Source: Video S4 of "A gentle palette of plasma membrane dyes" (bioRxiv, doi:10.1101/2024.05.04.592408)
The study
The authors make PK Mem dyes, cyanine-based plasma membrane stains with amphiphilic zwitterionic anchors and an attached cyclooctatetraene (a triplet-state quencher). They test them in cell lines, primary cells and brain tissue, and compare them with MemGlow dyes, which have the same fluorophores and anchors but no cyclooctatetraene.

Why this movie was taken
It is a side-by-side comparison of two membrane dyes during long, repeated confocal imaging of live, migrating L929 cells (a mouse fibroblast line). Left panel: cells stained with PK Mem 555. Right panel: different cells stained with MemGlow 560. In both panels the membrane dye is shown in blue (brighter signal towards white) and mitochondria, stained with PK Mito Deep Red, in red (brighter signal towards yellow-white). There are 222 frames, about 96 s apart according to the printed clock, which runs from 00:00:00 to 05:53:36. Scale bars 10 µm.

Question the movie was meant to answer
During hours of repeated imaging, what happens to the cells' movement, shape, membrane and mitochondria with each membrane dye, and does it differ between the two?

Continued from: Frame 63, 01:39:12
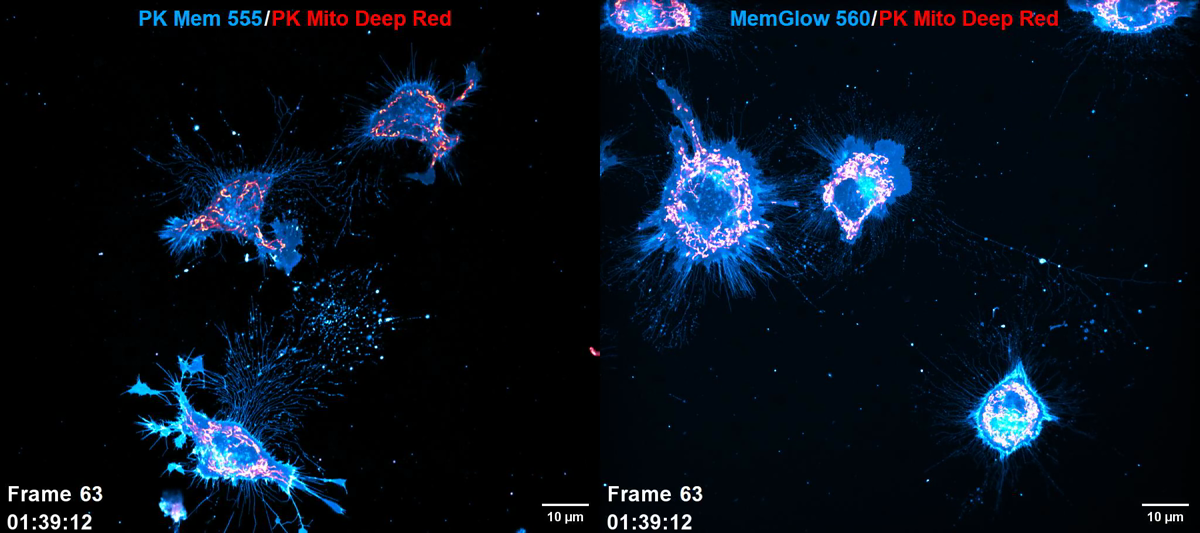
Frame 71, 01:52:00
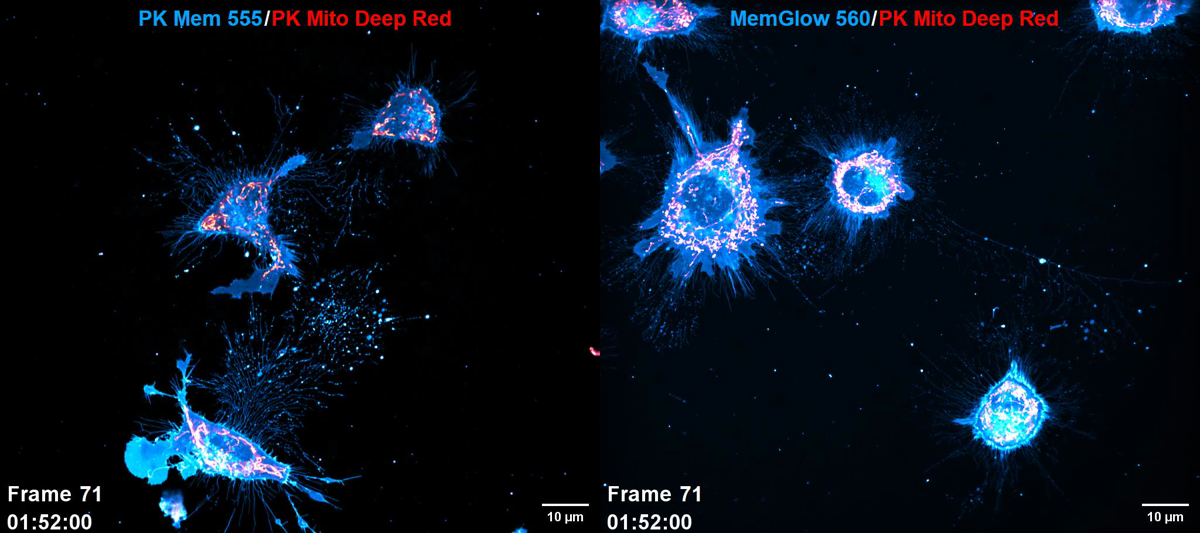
The PK Mem cells break out of their retraction phase, while MemGlow cells regain only small protrusions. The lower PK Mem cell opens a rounded lamella beside its spiky old edge by 104 min and enlarges it through 112 min. The lamella joins the body by a narrower neck and has few, if any, mitochondria, again suggesting that actin assembly does not need mitochondria close by. The tripolar cell steers its lower front sideways: the lobe becomes a smooth disk by 107 min, then narrows to a strip, as mitochondria line the arm behind it. It also grows a lobe toward the compact upper cell, which has pulled in both mitochondria-bearing arms and now opens a lamella toward it.

Under MemGlow, the large cell sprouts a process beside its long arm at 104 min; mitochondria enter by 107 min, while the old arm keeps only part of its mitochondria. The smaller cell retracts its mitochondria-filled tip by 106 min and becomes rounder, with small lobes turning over. The compact cell extends one short projection. MemGlow cells thus look less polarised, but their continuing protrusion and transport argue against arrest; photodamage remains unproven.

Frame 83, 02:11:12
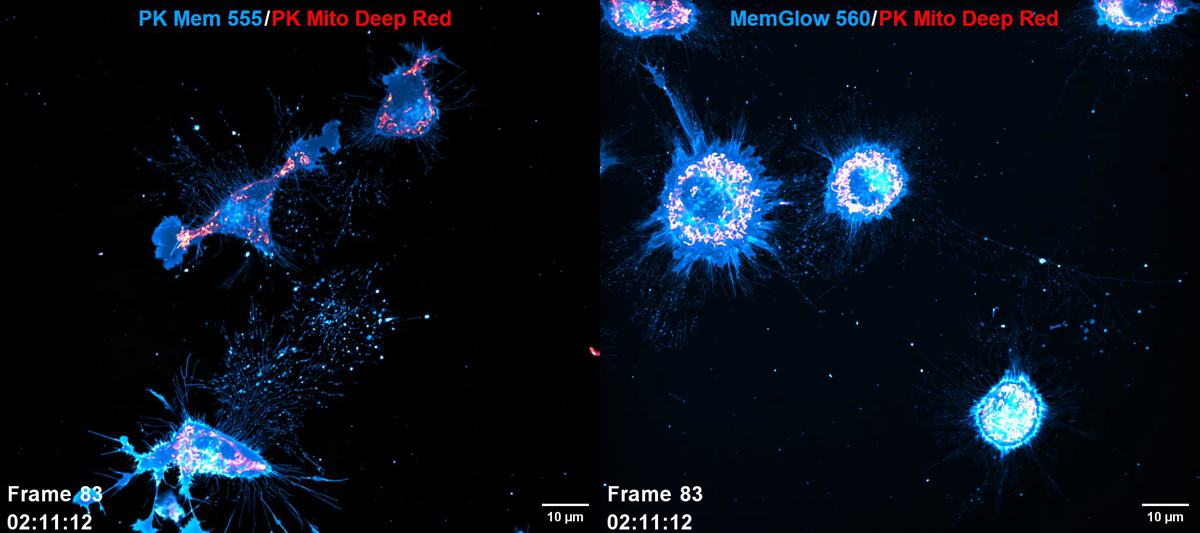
The two groups now diverge: the MemGlow cells lose polarity, while the PK Mem cells keep repolarising. The large MemGlow cell pulls in its mitochondria-filled process by 118 min and its mitochondria form a ring around the nucleus. The smaller cell loses its lobes and the compact cell its projection, and no broad lamella replaces them. Uniform cortical tension with weak Rac-driven protrusion would explain this symmetry. Cumulative photo-oxidation is now more plausible, although there are only a few cells and dye loading may differ. Their short, curled mitochondria may be fragmenting or simply crowded.

Under PK Mem, the compact upper cell opens a mushroom-shaped lamella within about 3 min, and mitochondria line its base by 122 min before it splits and shrinks to a narrow arm. The tripolar cell becomes bipolar: its lower arm empties and collapses as an opposing lobe grows from 122 min with mitochondria packed behind it. The lower cell's lamella breaks into stalked lobes, then spiky branches, as mitochondria leave the old forked arm; this is ordinary front turnover.

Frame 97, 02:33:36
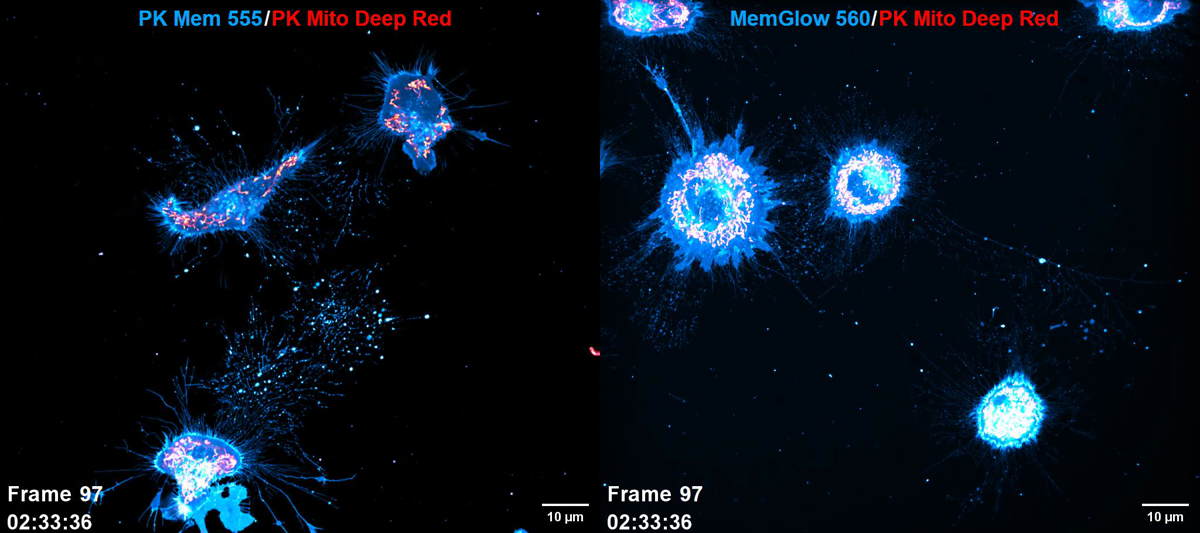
The divergence now looks sustained: over 22 min the MemGlow cells build no new leading front, while all three PK Mem cells keep reshaping theirs. The large MemGlow cell keeps its central nucleus and mitochondrial ring; its spiky rim becomes short, blunt lobes all round, so some actin-driven protrusion probably persists without a polarised direction. Its two neighbours stay rounded in place. Retained PK Mito signal and intact outlines argue against rupture or complete depolarisation; cumulative photodamage to polarity or adhesion signalling remains plausible but unproven.

Under PK Mem, the compact upper cell opens a lamella at one pole by 134 min, then withdraws it as an opposite lobe grows from about 136 min and receives mitochondria by 141 min. The bipolar cell loses its upper lobe; its lower lamella turns sideways, with mitochondria curving behind it, then collapses by 154 min. The lower cell withdraws its spiky branches and spreads a large lamella on a thick neck. Mitochondrial threads pack this neck from about 146 min but stop where the lamella begins, so organelles are loaded behind the front while the sheet itself advances without them.

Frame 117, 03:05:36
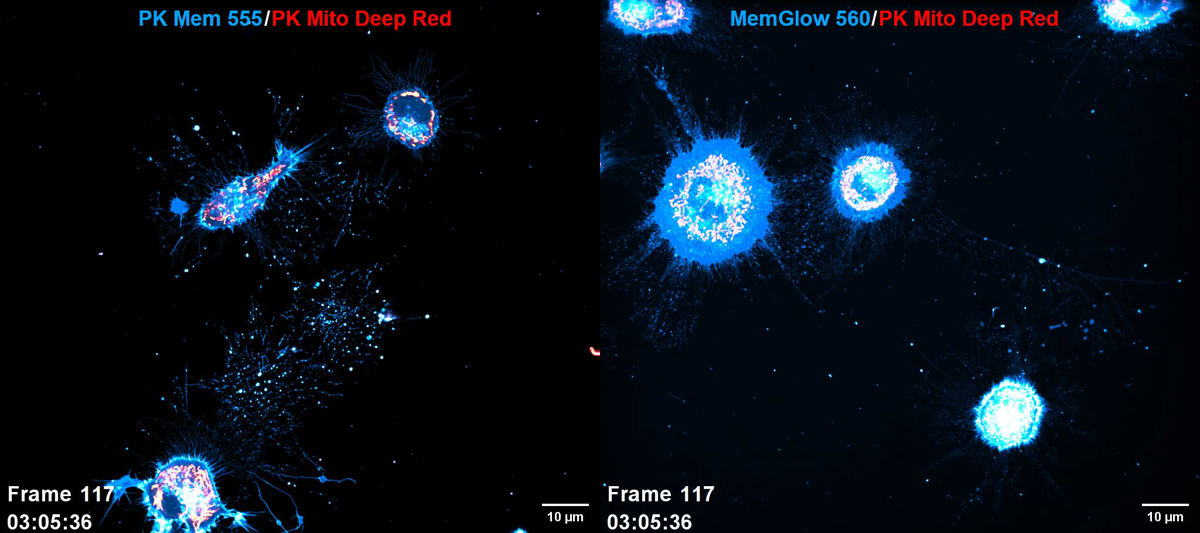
The MemGlow cells still spread without polarising. The large cell's blunt lobes widen and fuse from about 165 min, giving a smooth, almost circular skirt by 186 min, and its smaller neighbour gains a similar rim. Their nuclei and mitochondria stay central. Some edge extension therefore persists, but front-rear competition appears lost, perhaps through weakened contractility or unfocused Rac activity. Cumulative photodamage fits, but the mechanism is not shown. Their mitochondria now look mostly short and granular, though crowding limits that reading.

Under PK Mem, the lower cell keeps polarising: it shifts lobes to its other side, where one swells until about 170 min and then branches, while its body creeps several micrometres from the migrasome field, drawing out retraction fibres. The bipolar cell shortens, opens and partly withdraws an upper lamella, and leaves a small membrane patch beside its retreating end from 174 min. The compact upper cell extends a mitochondria-bearing lobe, withdraws it and rounds up, so rounding alone is not specific to MemGlow; whether it repolarises is the useful test.

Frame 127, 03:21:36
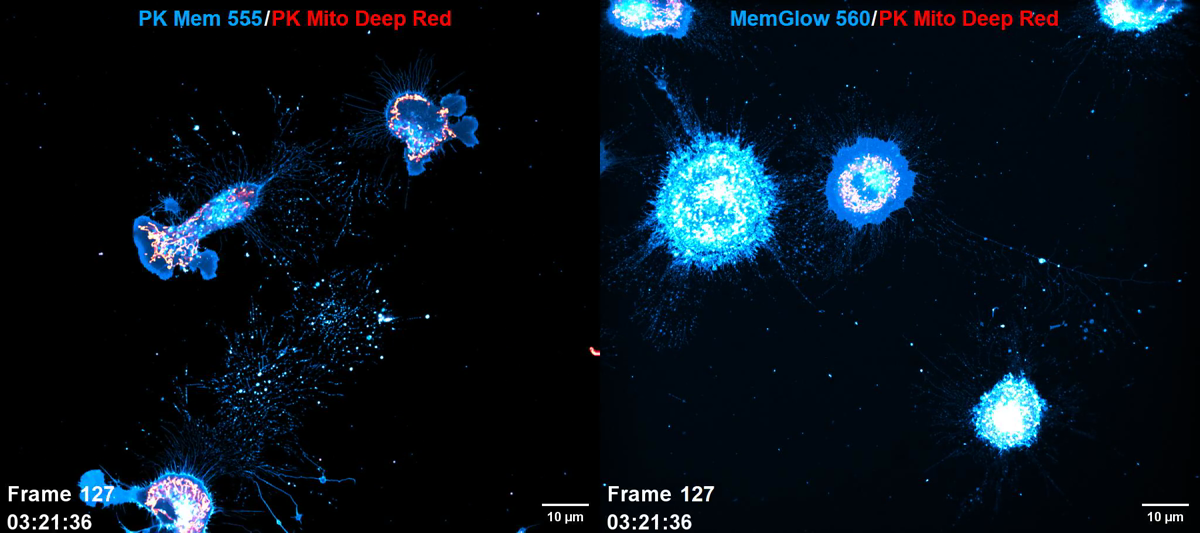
The large MemGlow cell abruptly fails, probably by losing plasma membrane integrity. Until 190 min it keeps its smooth skirt, clear nucleus and mitochondrial ring. At 192 min the skirt pulls back to fibres and PK Mito briefly brightens; by 194 min PK Mito is diffuse and reaches the nucleus, and by 197 min it is nearly undetectable and granular MemGlow fills the cell. A high membrane potential concentrates PK Mito Deep Red until it self-quenches (PMC12700901), so sudden release from depolarising mitochondria could explain the flash. MemGlow then probably enters through a leaky membrane and coats internal membranes. Sharp fibres and an intact-looking neighbour make focus drift unlikely. Lytic death after cumulative photo-oxidation fits, but no permeability marker proves it. The compact cell turns granular too at about 202 min; the smaller neighbour keeps its mitochondria and widens its skirt.

All three PK Mem cells make new fronts. The bipolar cell opens a lamella from 190 min, and long mitochondria stream in by 194 min and fan out, showing working transport. The rounded upper cell sprouts lobes from about 192 min, later with mitochondria at their bases, so its rounding was reversible. The lower cell turns a spiky side process into a stalked lamella.

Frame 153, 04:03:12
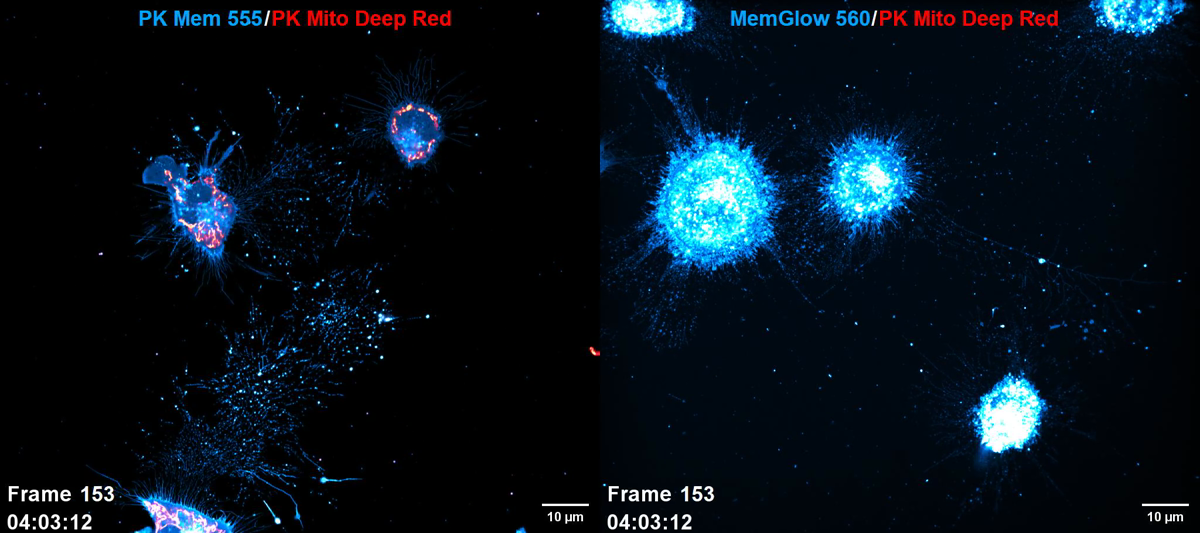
Three more MemGlow cells reach the failed state, so the large cell's death was not a one-off. The smaller neighbour keeps its skirt and mitochondrial ring until 208 min; the skirt then shrinks to fibres by 216 min, when PK Mito flares and spreads between the mitochondria and over the nucleus. PK Mito is almost gone by 219 min, and granular MemGlow fills the cell by 222 min. One cell at the upper edge repeats this order at about 229-233 min: rim breakdown, diffuse PK Mito, then granular MemGlow. The other is granular by 219 min, as small particles appear around it, probably shed membrane. Edge collapse, depolarisation and dye entry through a leaky membrane still fit best, probably after cumulative photo-oxidation. The large cell stays locked in outline, its fibres still anchored, like a dead cell held by its adhesions. The compact cell puts out only a faint, brief process near 238 min, perhaps a bleb.

The PK Mem cells keep repolarising. The bipolar cell moves its mitochondria-filled front sideways, withdraws it by 229 min, then opens lamellae on the opposite side that mitochondria enter by 237 min. The upper cell pulls in a mitochondria-bearing arm, leaves a membrane scrap and rounds again. PK Mito is dimmer from 222 min, but its threads persist, so bleaching or focus drift is likelier than collapse.

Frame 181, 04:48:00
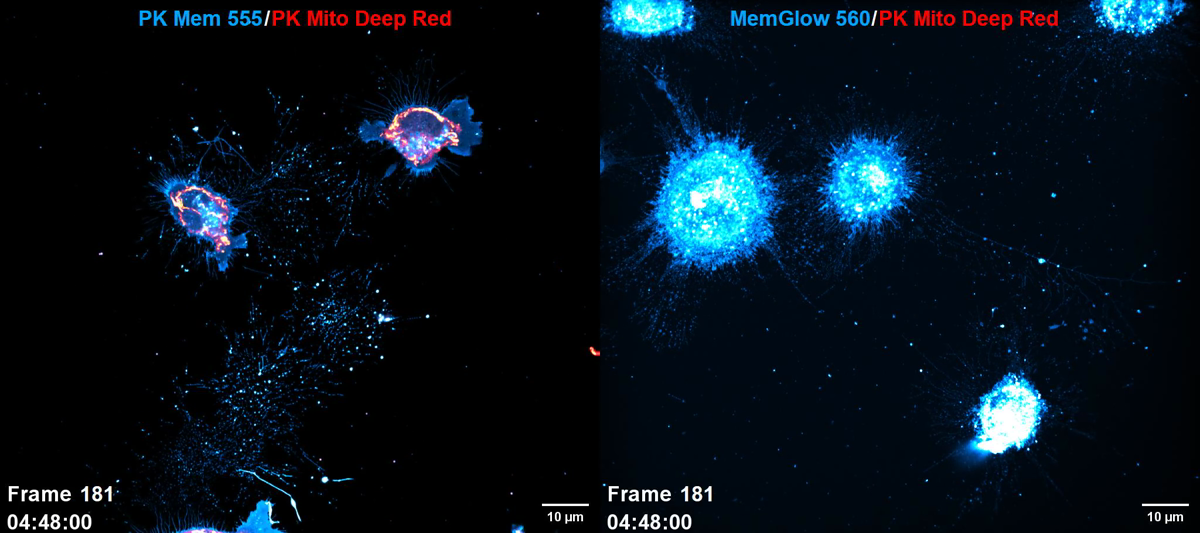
The contrast is now between living PK Mem cells and MemGlow cells that show no recovery. The bipolar PK Mem cell cycles its front around its body: it drops its upper lamella, leaving a membrane scrap, then sends mitochondria-bearing arms downward by 251 min and toward its neighbour by 258 min. Broad upper lamellae follow by 274 min, and finally a new lower arm. The rounded upper cell sprouts lobes from 266 min, then extends opposing lamellae with mitochondria reaching into both bases, so its second rounding was reversible too. The lower cell moves largely out of view but still opens lamellae.

PK Mito brightens to long perinuclear threads from 266 min, so the earlier dimming was probably focus drift rather than bleaching or depolarisation. Bright perinuclear PK Mem puncta probably mark endocytosed dye.

The MemGlow cells stay locked in outline without visible mitochondria, fitting death in place. The compact cell's hazy bulge grows slowly, probably a passive bleb.

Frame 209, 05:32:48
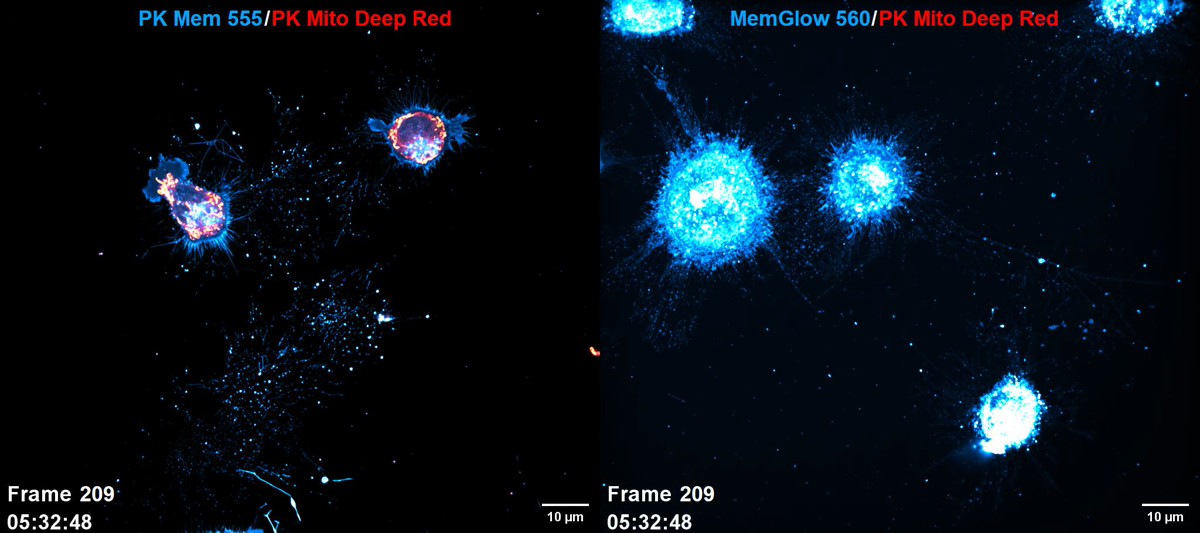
The PK Mem cells still repolarise, though the upper cell becomes mostly round. The bipolar cell pulls in its lower arm by 296 min, opens lamellae on several sides by 310 min, then packs mitochondria into a lower lobe by 325 min. By 333 min that lobe has gone, leaving short fibres, while mitochondria fill a new lobe at the opposite pole. Adhesion, contraction and microtubule transport therefore probably still work. The upper cell replaces its opposing lamellae with one mitochondria-bearing front by 296 min and withdraws it by 302 min; after that only small lobes come and go, at about 304, 320-323 and 330 min. From about 302 min a diffuse PK Mito haze appears over its nucleus, which stayed largely clear when the cell was rounded before, so some dye may be leaving its mitochondria. Mitochondria in both cells also look shorter and more beaded, although they remain bright; mild late stress is plausible. The lower cell still pushes lamellae into view at the field edge.

The MemGlow cells remain locked and without visible mitochondria, as expected after death. The compact cell's bulge extends at 310 min and shrinks by 315-318 min; a loose bleb deflating or shifting focus is likelier than renewed motility.

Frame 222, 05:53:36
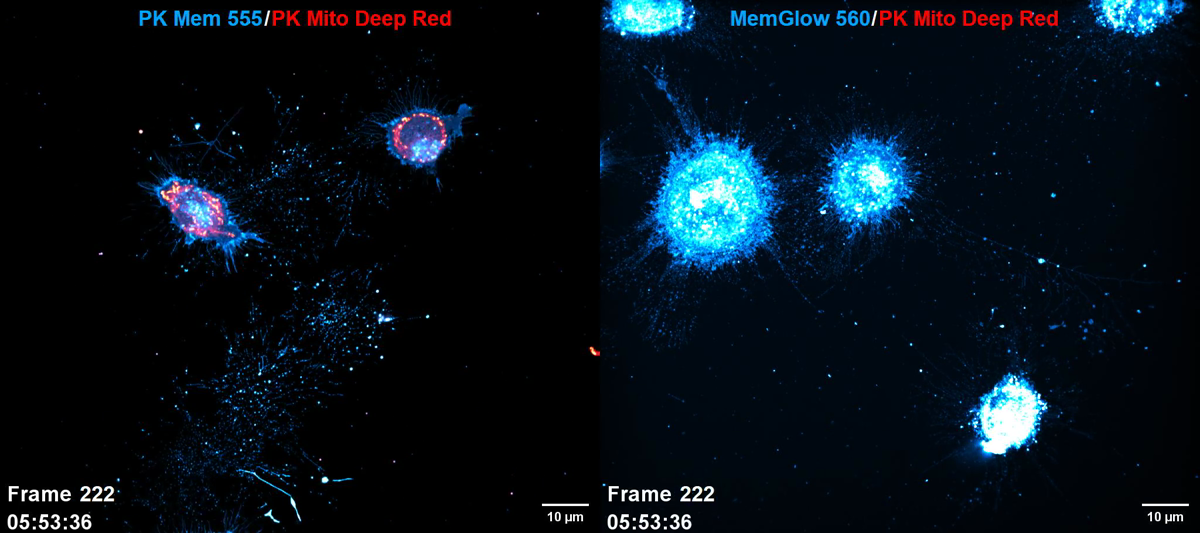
The PK Mem cells are still repolarising as the movie ends, nearly six hours in. The bipolar cell splits its mitochondria-packed lobe into two lamellae by 336 min, and these turn ragged and shrink. A lamella opens at the opposite pole from 342 min; mitochondria crowd its base by 347 min, and it spreads until 350 min, then collapses to spikes by 354 min with a mitochondrial strand still reaching toward it. Rapid edge loss with slower mitochondrial withdrawal fits intact contraction and microtubule transport. The upper cell stays round but moves small lobes around its rim, so its protrusion is weaker but not arrested. Its nucleus keeps a diffuse PK Mito haze, and the bipolar cell's cytoplasm looks hazier too, which may mean partial depolarisation or dye redistribution. Mitochondria in both cells look partly continuous again, so progressive fragmentation is not evident. The lower cell still extends lamellae at the field edge.

The MemGlow cells remain locked, granular and without visible mitochondria, so their failure was not reversed. The contrast supports less phototoxicity with cyclooctatetraene, but the few cells and possible differences in dye loading or light dose leave singlet-oxygen damage inferred, not shown.

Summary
L929 fibroblasts move by spreading actin-driven lamellae, gripping the substrate and contracting the rear. Mitochondria usually follow into protrusions, probably along microtubules. For about 90 min cells under both dyes exchanged fronts every few minutes, pulling back old lobes and leaving anchored retraction fibres. Between about 99 and 131 min the MemGlow cells lost polarity: the large cell's mitochondria gathered in a ring around a central nucleus, and no directed front returned. By 186 min the large cell had spread a smooth, nearly circular skirt, and its smaller neighbour followed. The large cell failed at about 190–197 min and the neighbour at about 208–222 min: the skirt pulled back to fibres, PK Mito briefly flared and spread over the nucleus, then vanished, and granular MemGlow filled the cell, probably through a leaky membrane. The compact cell and both upper-edge cells had also turned granular by about 235 min, so none of the five MemGlow cells in view kept visible mitochondria. None recovered. The PK Mem cells kept repolarising. The lower one crept largely out of view, leaving fibres and puncta, and the other two still remodelled protrusions and held bright mitochondria at 353 min, although the upper one was mostly round and showed a diffuse PK Mito haze from about 302 min.

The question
The movie clearly shows different outcomes, but only partly explains them. Under PK Mem 555, cells kept changing shape, transporting mitochondria and retaining PK Mito signal for nearly six hours; earlier dimming recovered, but late beading, rounding and PK Mito haze suggest some mild stress. Under MemGlow 560, cells were motile at 56 min, less polarised by 99 min, circular and non-polar at 186 min, and granular without visible mitochondria at the end; 190–235 min shows the failures. Less phototoxicity with cyclooctatetraene fits. MemGlow signal began stronger over cell bodies, yet the lower PK Mem cell's lamellae became brighter on display than MemGlow ones within about 30 min and it kept moving, which makes loading alone a weaker explanation, if the display scales are comparable. Each field holds few cells, and no unilluminated or singlet-oxygen control is shown, so the cause remains inferred.

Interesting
First, MemGlow cells lost polarity about an hour before losing PK Mito signal, and two spread symmetrically in between. Failure then ran in a similar order in three cells: edge collapse, PK Mito release, granular MemGlow. PK Mito Deep Red self-quenches when concentrated by a high membrane potential (PMC12700901), so the one-frame flare probably marks sudden depolarisation. Damage may reach Rac/RhoA signalling, contractility or adhesion before membrane integrity fails, but that mechanism is a guess. Rac/RhoA biosensors, traction force imaging and a permeability dye, with varied light dose, would test it.

Second, the lower PK Mem cell enlarged lamellae at 69–80 and 104–112 min with one or no visible mitochondria, and at 146–154 min with mitochondria stopping at the lamella's base, while mitochondria-filled lobes often collapsed. Local mitochondria may be neither required nor sufficient for a front; glycolysis supplies lamellipodial ATP in podocytes (PMC4683464) and could do so here. I am moderately confident, since dim ones could be missed. ATP sensors, glycolysis inhibition and forced mitochondrial relocation would test it.

Third, the migrating PK Mem cell left fibres and puncta, probably migrasomes, and about 60% of sampled puncta from the first frame still have a match in place at the end. They could serve as lasting signals or tracks. Identity is uncertain; tetraspanin-4 labelling and following later cells across the trail would test it.

